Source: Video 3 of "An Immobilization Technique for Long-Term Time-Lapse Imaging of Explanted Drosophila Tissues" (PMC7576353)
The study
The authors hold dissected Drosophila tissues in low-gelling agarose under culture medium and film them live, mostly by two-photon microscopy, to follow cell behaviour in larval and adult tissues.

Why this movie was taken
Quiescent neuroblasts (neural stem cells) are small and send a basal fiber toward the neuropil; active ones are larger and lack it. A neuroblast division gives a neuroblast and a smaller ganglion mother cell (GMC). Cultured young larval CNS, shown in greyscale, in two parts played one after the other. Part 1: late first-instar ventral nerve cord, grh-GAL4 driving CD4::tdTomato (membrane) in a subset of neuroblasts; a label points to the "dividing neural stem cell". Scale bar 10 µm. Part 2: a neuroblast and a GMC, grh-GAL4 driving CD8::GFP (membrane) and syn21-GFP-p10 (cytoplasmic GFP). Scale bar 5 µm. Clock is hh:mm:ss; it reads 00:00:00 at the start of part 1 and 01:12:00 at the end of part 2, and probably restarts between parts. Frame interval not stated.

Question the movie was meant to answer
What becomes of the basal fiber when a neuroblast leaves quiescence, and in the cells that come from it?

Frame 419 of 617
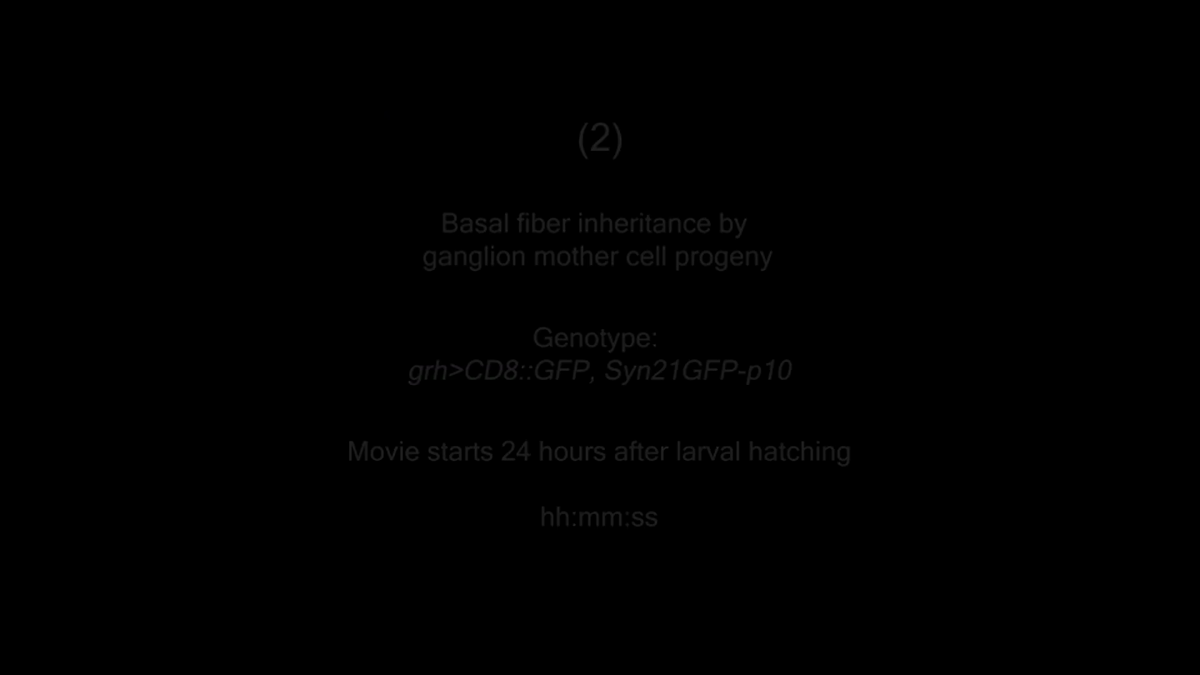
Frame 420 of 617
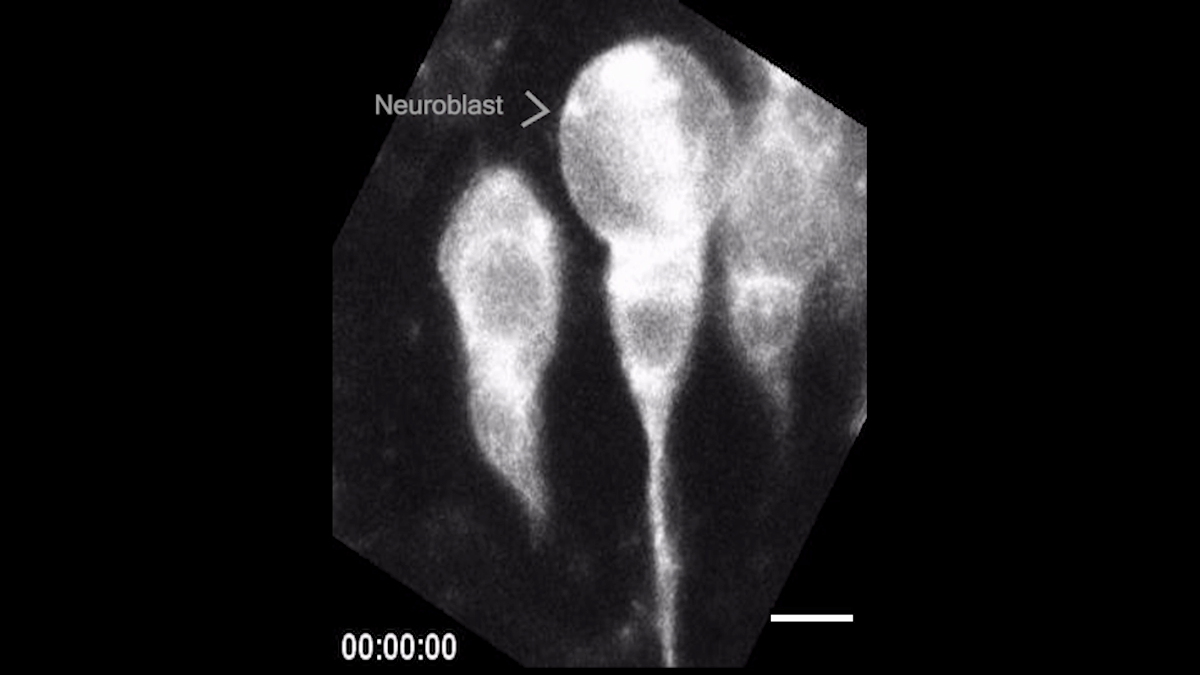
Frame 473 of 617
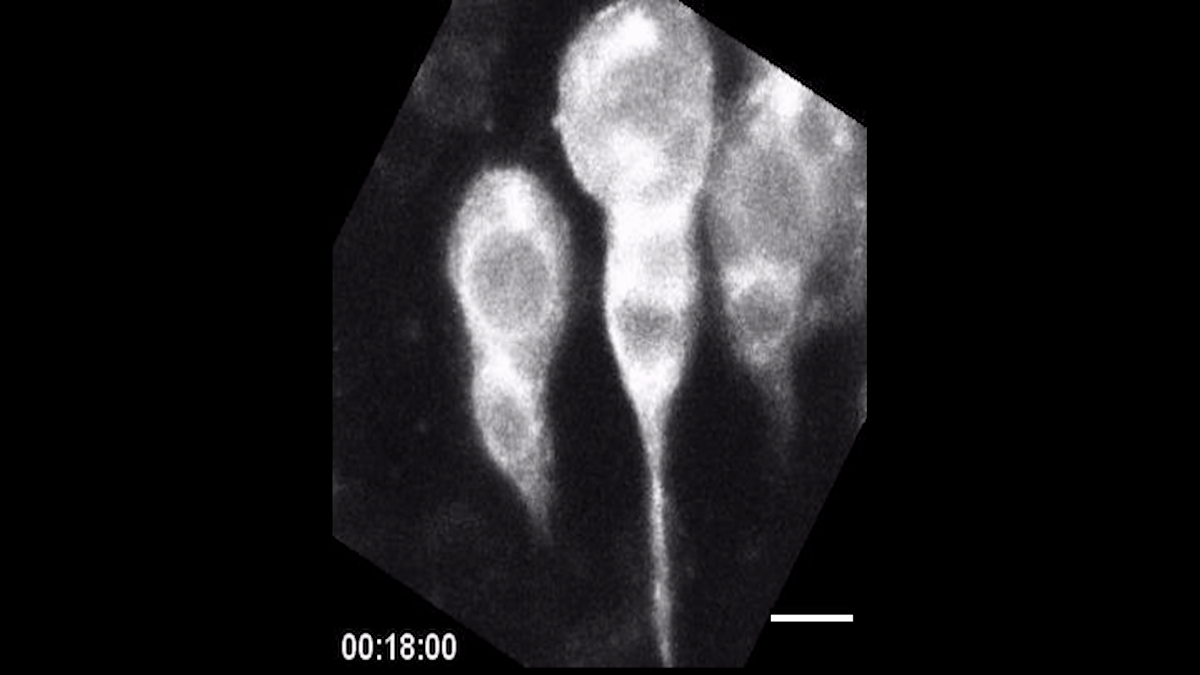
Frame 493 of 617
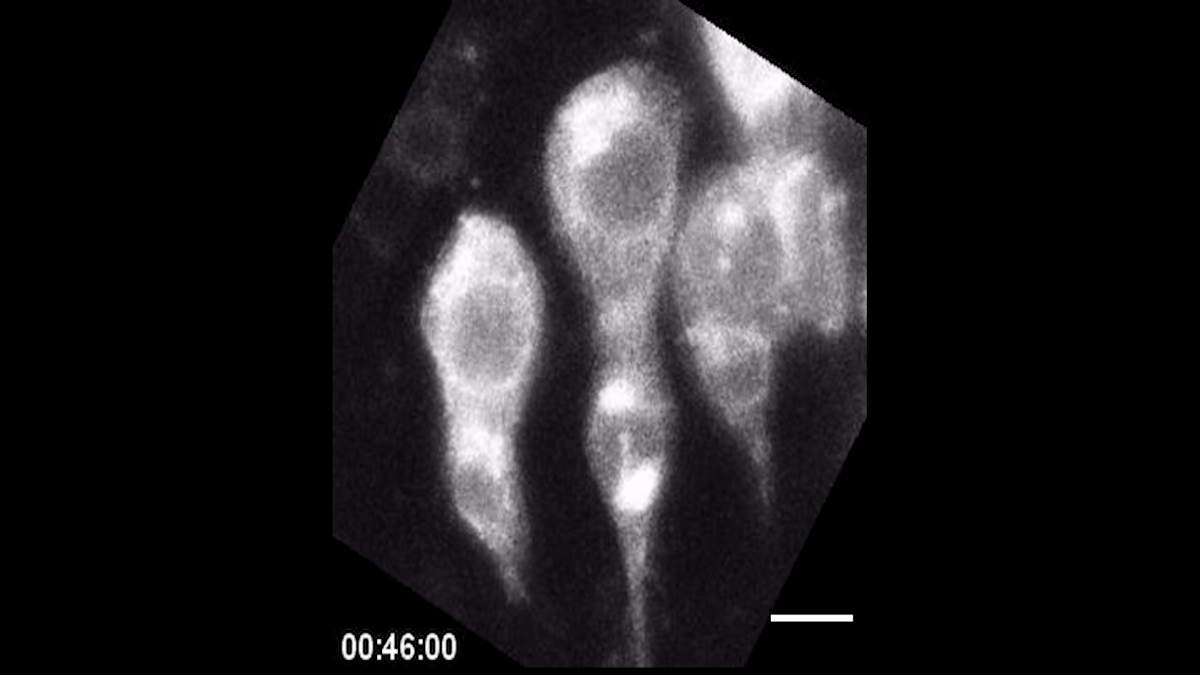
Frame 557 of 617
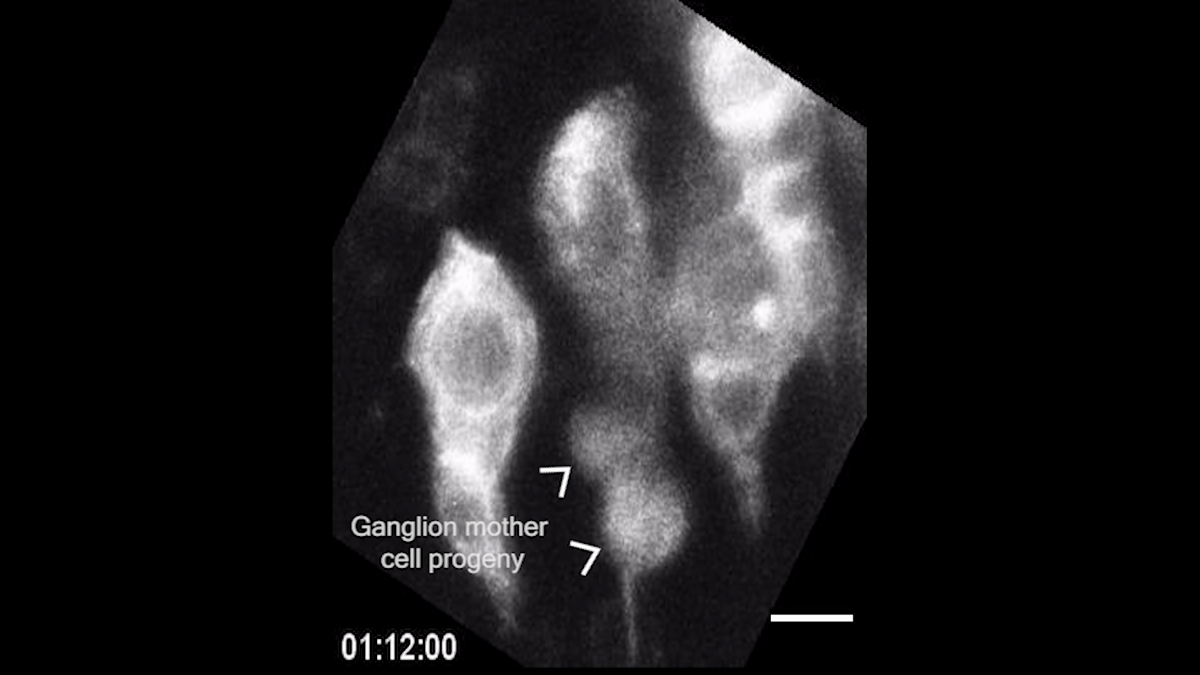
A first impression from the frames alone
The GMC nucleus slides basally along the fiber axis before the cell rounds, resembling nucleokinesis. Frames: at 18–34 min the dim nucleus sits high in the tapered GMC. By 46 min it and the cell body lie about 3–4 µm (my estimate) lower, measured against the neighbouring neuroblast's nucleus, while the region linking the GMC to its neuroblast lengthens. A nucleus-like dim zone is still present, so much of the shift precedes the compact rounded body at 56 min. This weakens the earlier note that mitotic rounding explains most of the movement. The authors label the basal movement but the movie gives no mechanism. Inference: the soma may translocate into the funnel of an anchored fiber, as migrating neurons move along a leading process, or the fiberless cell born above it may push it down.

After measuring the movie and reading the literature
Fiber-bearing fly progenitor shifts basally before dividing
One fly nerve-cell precursor that still carries its parent's fiber stays nearly still, then moves its whole cell body about 4 micrometres toward the fiber as it appears to enter division; five reactivating stem cells in a companion movie shift the same way around division (one of them only slightly), but whether the fiber causes this was not tested.

What could not be tested comes first. No fiberless dividing cell was usable as a control, and there is no fiber cut, chromatin marker or 3D stack. The role of the fiber and the mechanism are therefore open.

A neuroblast leaving quiescence passes its basal fiber to its first ganglion mother cell (GMC). The first reader saw such a GMC's nucleus slide down the fiber before rounding and likened it to nucleokinesis.

In this one GMC the movement is real but smaller by 46 min than claimed. The field drifts, so I used three landmarks in neighbouring lineages: the shift from 34 to 46 min is 1.9 um on average (1.6-2.4; 1.1 against its own neuroblast), reaching about 4 um by 54-56 min, while the landmarks shift at most 1.2 um relative to each other. A sharp break falls at 36-39 min with every reference. Some 1.2 um of earlier motion, mostly in the first 4 min, is also present.

The break coincides, within 2-4 min sampling, with texture in the dim nuclear zone and bright caps above and below it; the zone is lost at 52-56 min and cleavage is visible by 68 min. I infer prophase to prometaphase. Against a simple version, the zone is dark again at 44-46 min, and the fiber base seems to widen from 20 to 34 min, before the move, as a dilating leading process might; brightness changes confound that measure. About two-thirds of the shift occurs while the dim zone is visible, so compact rounding is not the main cause. But the basal taper advances with the nucleus by 2-3 um, then stalls while the cell compacts. The soma moves; the nucleus does not slide within a fixed cell.

In Movie 2, five of five dividing neuroblasts picked by eye moved toward the fiber side by 1.5-5.5 um; four are clear in size, one of these with an unstable outline, and one is marginal. Four returned fully and one partly. A push from cells behind is not excluded: a dim body lies behind the first neuroblast, and a fiberless cell lies above the GMC.

The source already labels the GMC's basal movement, and Figure 2B's legend describes one neuroblast moving dorsally, then rounding; the text passages read do not measure or interpret it. The nearest behaviour in a paper I opened is mitotic somal translocation of human outer radial glia (PMC7467727). What is left as new is modest: size, onset and two-phase course in one GMC, and reversibility in neuroblasts. It is a candidate fly case of a known kind.

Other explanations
(1) Interphase nucleokinesis, nucleus sliding inside a fixed cell: 10%. For: dim zone persists to 48 min and is dark at 44-46; the fiber base seems to widen at 20-34 min before the move. Against: basal edge moves as far as the nucleus; onset coincides with caps. 
(2) Pure mitotic rounding with fixed basal end: 12%. For: fits 48-56 min and could explain the 1.5 um NB. Against: basal taper advances 2-3 um first. 
(3) Push by the fiberless cell above (second dim zone at 10-20 min): 10%, not excluded. Against: the link lengthens and dims (201->143 grey levels), but dimming is also expected from focus change or bleaching, and neck widths were too noisy to use. The Movie 2 NBs do not settle it: a dim small body lies on the apical side of the first one at frames 237-239, so a neighbour behind it cannot be ruled out. 
(4) Tilt, refocus or drift: 12%. For: field drift, own NB shrinking and dimming, smaller shift against own NB, fiber dimming. Against: controls at most 1.2 um, abrupt onset, division shape sequence.

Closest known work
Nearest, opened: PMC7576353 (source): the movement is labelled in the GMC and described for one NB; left as new are the drift-corrected size, the sharp onset with mitosis-like changes, and the whole-soma, two-phase course in one GMC, plus the return in NBs. Nearest behaviour elsewhere, opened (passages): PMC7467727, mitotic somal translocation of human outer radial glia along the basal process just before division (it cites Hansen 2010, Ostrem 2014); same order of events, different organism, much longer process, and mechanism not compared. PMC10913722 (opened, passages): review that repeats fiber inheritance. PMC13226747 (opened; one passage returned): neuron-like quiescent NBs, projection only. PMC8641948 (abstract only): early mitotic cortical flows in NBs, a lead. Searches 16-18, 24-26, 28, 32, 35, 38 found no fly report of the translocation; they cover open titles and abstracts only.

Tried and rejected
Own NB as reference: reported but weak (section changes; no nucleus is seen at 0-6 min). GMC patch after 66 min: cell has divided. Neck width: several zero values, not used. Fiber-surface bumps: too few. Fiber brightness: confounded by focus and bleaching. Movie 1 GMC as fiberless control: no outline or axis. Movie 3 part 1: NB already rounded at time zero. Earlier claims that the Movie 2 NBs had no cell above them, and that 0.24 um/min was measured uniformly, are withdrawn or narrowed (rates 0.22-0.26 by reference).

